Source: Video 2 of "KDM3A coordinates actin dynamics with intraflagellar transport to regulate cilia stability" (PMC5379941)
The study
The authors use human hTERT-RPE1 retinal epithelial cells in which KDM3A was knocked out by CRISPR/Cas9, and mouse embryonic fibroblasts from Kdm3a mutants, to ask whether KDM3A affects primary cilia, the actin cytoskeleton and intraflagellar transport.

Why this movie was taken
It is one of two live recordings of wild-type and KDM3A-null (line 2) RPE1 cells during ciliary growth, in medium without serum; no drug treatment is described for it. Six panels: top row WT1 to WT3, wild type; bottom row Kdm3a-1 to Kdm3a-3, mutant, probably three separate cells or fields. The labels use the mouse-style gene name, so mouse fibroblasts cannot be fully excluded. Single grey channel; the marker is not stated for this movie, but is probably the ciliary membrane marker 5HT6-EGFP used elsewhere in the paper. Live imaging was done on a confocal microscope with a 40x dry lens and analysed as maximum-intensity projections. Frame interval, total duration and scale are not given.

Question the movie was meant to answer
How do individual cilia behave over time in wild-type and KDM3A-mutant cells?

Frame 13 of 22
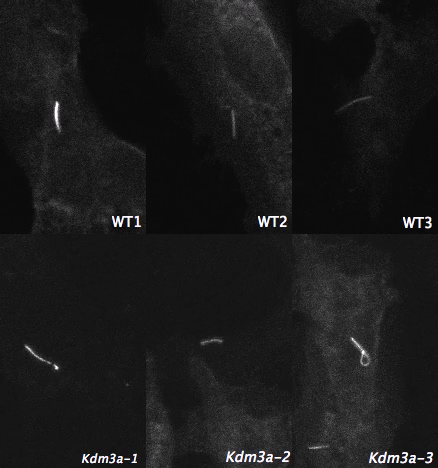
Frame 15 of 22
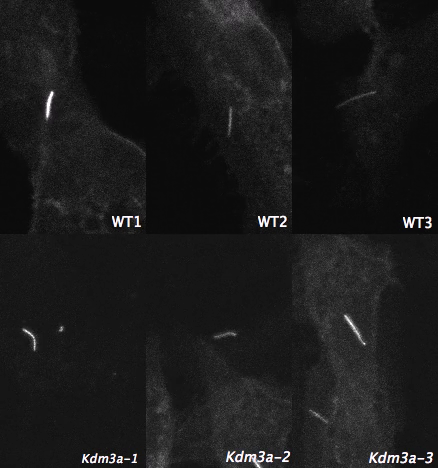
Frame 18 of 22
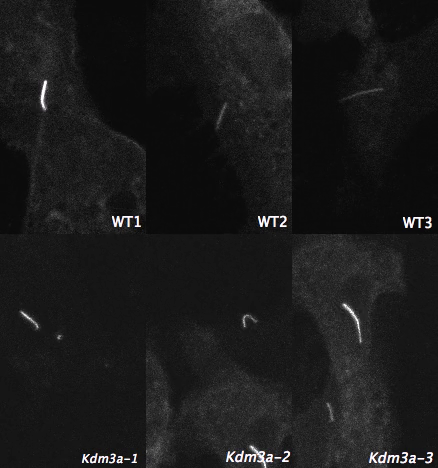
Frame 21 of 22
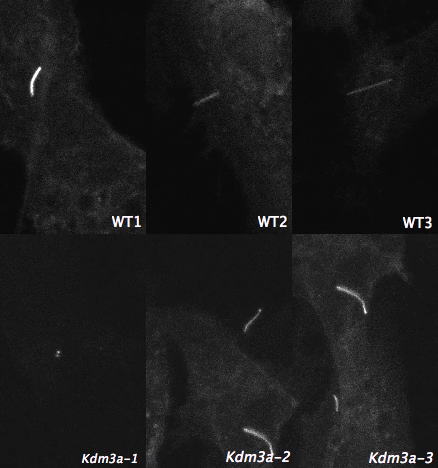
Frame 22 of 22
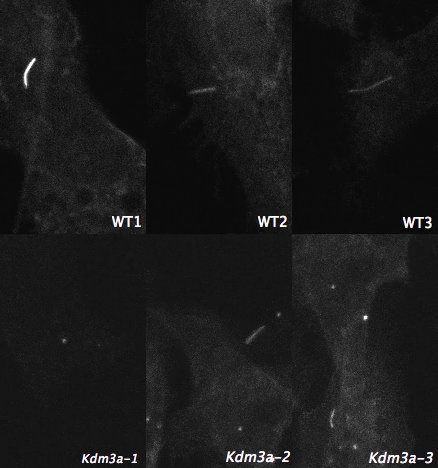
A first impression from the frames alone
Whole mutant shafts vanish in one frame step, leaving a spot near each former end. Seen: in both cells an intact cilium is replaced within one interval (11 min by the Video 1 clock) by two puncta close to where its two ends had been. In Kdm3a-3 the distal-looking spot is much brighter than the other, and most of the label is gone. The overlapping Kdm3a-2 panel shows the same pair with the same spacing. Known: IFT-dependent resorption is usually gradual and shortens from the tip, and a cilium cut at its base should leave as one rod. Inference: losing the middle while both ends stay in place fits neither. Possible causes are membrane pearling or vesiculation along the shaft with remnants held at base and tip, axoneme collapse with membrane drawn to both ends, or a tip stuck to a neighbouring surface. A shaft arched out of the imaged depth could look the same.

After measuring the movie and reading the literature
Mutant cilia abruptly become two end spots
In one recording of cells lacking KDM3A, three full-length cilia each disappeared within one roughly 11-minute step and left two spots near their former ends; this is probably an abrupt form of the cilium break-up and shedding already reported, caught too coarsely in time to show how it happens.

What could not be tested comes first: with 11 minutes between frames, projected images and only a membrane marker, severing, vesiculation, collapse and shedding cannot be told apart. What follows is an outcome seen in 3 mutant cilia of one recording (at least 3 of the authors' 10; 0 of their 5 wild-type cilia).

A cilium normally shrinks from its tip or is cast off as one piece. The first reader saw two mutant cilia replaced by dots in one step, and the pixels bear this out. In Kdm3a-3 a rod about 40 px long in frame 21 becomes two spots 44 px apart in frame 22, holding about 26% of the earlier window signal. In Kdm3a-1 a rod in frame 18 becomes two end spots with about a third of the signal. Stable neighbours changed by at most about 12%; Kdm3a-2 fell by a third, but as its tip bead visibly came off.

The parent field, Video 1, holds a third case: cilium C, a rod for 18 frames, became two spots in frame 19, with remnants staying to the end and no rod returning. Video 2 is cropped from Video 1, so no other recording repeats this clearly. K1 and C were lost in the same interval, leaving room for a shared trigger. Video 4 is a weak negative and Video 3 a faint, gradual resemblance.

Two points soften the original reading. 'Both ends stay' lasts one frame in Kdm3a-1. And little membrane need move to the ends: Kdm3a-3 already had a swollen tip and thin neck, and C an end spike, and the bright spots hold about that much or slightly more. What vanished is mostly the middle. Against one tidy rule, Kdm3a-1 keeps its brighter spot at the opposite end, and lacked a tip swelling.

The best account (inference, about 55%) is abrupt break-up and shedding of an unstable, beaded cilium. The authors report fragmentation and bulge shedding in these videos and show broken cilia in Fig 5C. The main rival is whole-cilium shedding smeared by the z-scan, as described in IMCD3 cells. A rod leaving the imaged depth is less likely, since it would give one dot, but for Kdm3a-3, lost at the last frame, it cannot be checked.

The paper covers the phenomenon in general, and instant loss and fragmentation are known elsewhere. Only the two-remnant, whole-shaft form is left as new: a real but modest variant.

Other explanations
1) Whole-cilium shedding caught while moving during the z-scan, so one object looks like separate pieces; about 15%. For: PMC6699714 interprets the fragmented look of a shed cilium this way; fits K1's one-frame pair. Against: two compact spots near both former ends in all 3, and spots staying local for four frames in C.
2) Rod tilted or arched out of the imaged depth; about 10%. For: no z-slices; K3 is lost at the final frame; in Video 3 f18-19 a rod appears where a spot had been. Against: one vertical rod gives one spot, not two 44 px apart; K1 and C show no rod afterwards; neighbours in focus.
3) Fast axoneme collapse with membrane drawn to both ends; about 8%. For: small excess in the bright spots of K3 and C. Against: K3's other spot lost label, and most label is gone.
4) Label taken back into the cell; about 5%. Cell puncta 18 to 21 (K3 cell, within its earlier 14-22 range) and 4 to 6 (C cell; earlier 6-7): no support, but diffuse re-entry would be missed.
5) Light stress or a shared disturbance (K1 and C go in the same interval); about 7% as the main story, and possible as a trigger for any of the above. A faint closed ring in C's cell in f19 only is unexplained.
Display gain, bleaching, splice or duplicate frames: not supported as main cause.

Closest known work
Nearest: PMC5379941 (source, opened), the same recording: reports fragmentation and shedding of these cilia. Left as new: only the form of the loss, whole shaft in one step with two end remnants, in 3 cilia.
PMC6699714 Mirvis 2019 (opened passages): IMCD3, serum-induced; most cilia lost in one frame by whole-cilium shedding, and a shed cilium may look fragmented through motion during the z-stack. Same: abrupt loss of a membrane-marked cilium. Differs: wild-type cells, serum, full removal of label rather than paired spots; 90 s sampling; starved controls kept their cilia.
PMC12324684 CCDC66 2025 (opened passages): depleted serum-starved cells show tip vesicles and breakage of longer fragments; instant loss on serum. Differs: gene; paired end remnants not described in the passages read.
PMC8789910 PIP2 2022 (opened passages): 5HT6-labelled swellings and fission of tip vesicles; the shortened shaft stays.
PMC7368097 (opened passages): only cites shedding and instant severing.
PMC11724091, PMC6219037 (search listing only, not opened): ectocytosis, tip excision.

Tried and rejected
Global focus loss or gain change (stable rods within about 12%; K2's 34% fall has a visible cause, its bead release). Kdm3a-2 panel as a second example (same recording). Video 1 as independent replication. Collection of most shaft membrane into the end spots (at most a small gain). Internalisation into new cell puncta (no clear rise). Automatic end-of-track search in Video 4: many tracks are cell edges, galleries incomplete, so a weak negative. One script returned no output and was rerun as a check. WT1 and WT2 tracks in a check were empty, so WT rests on a check tracks, WT3 and viewing.

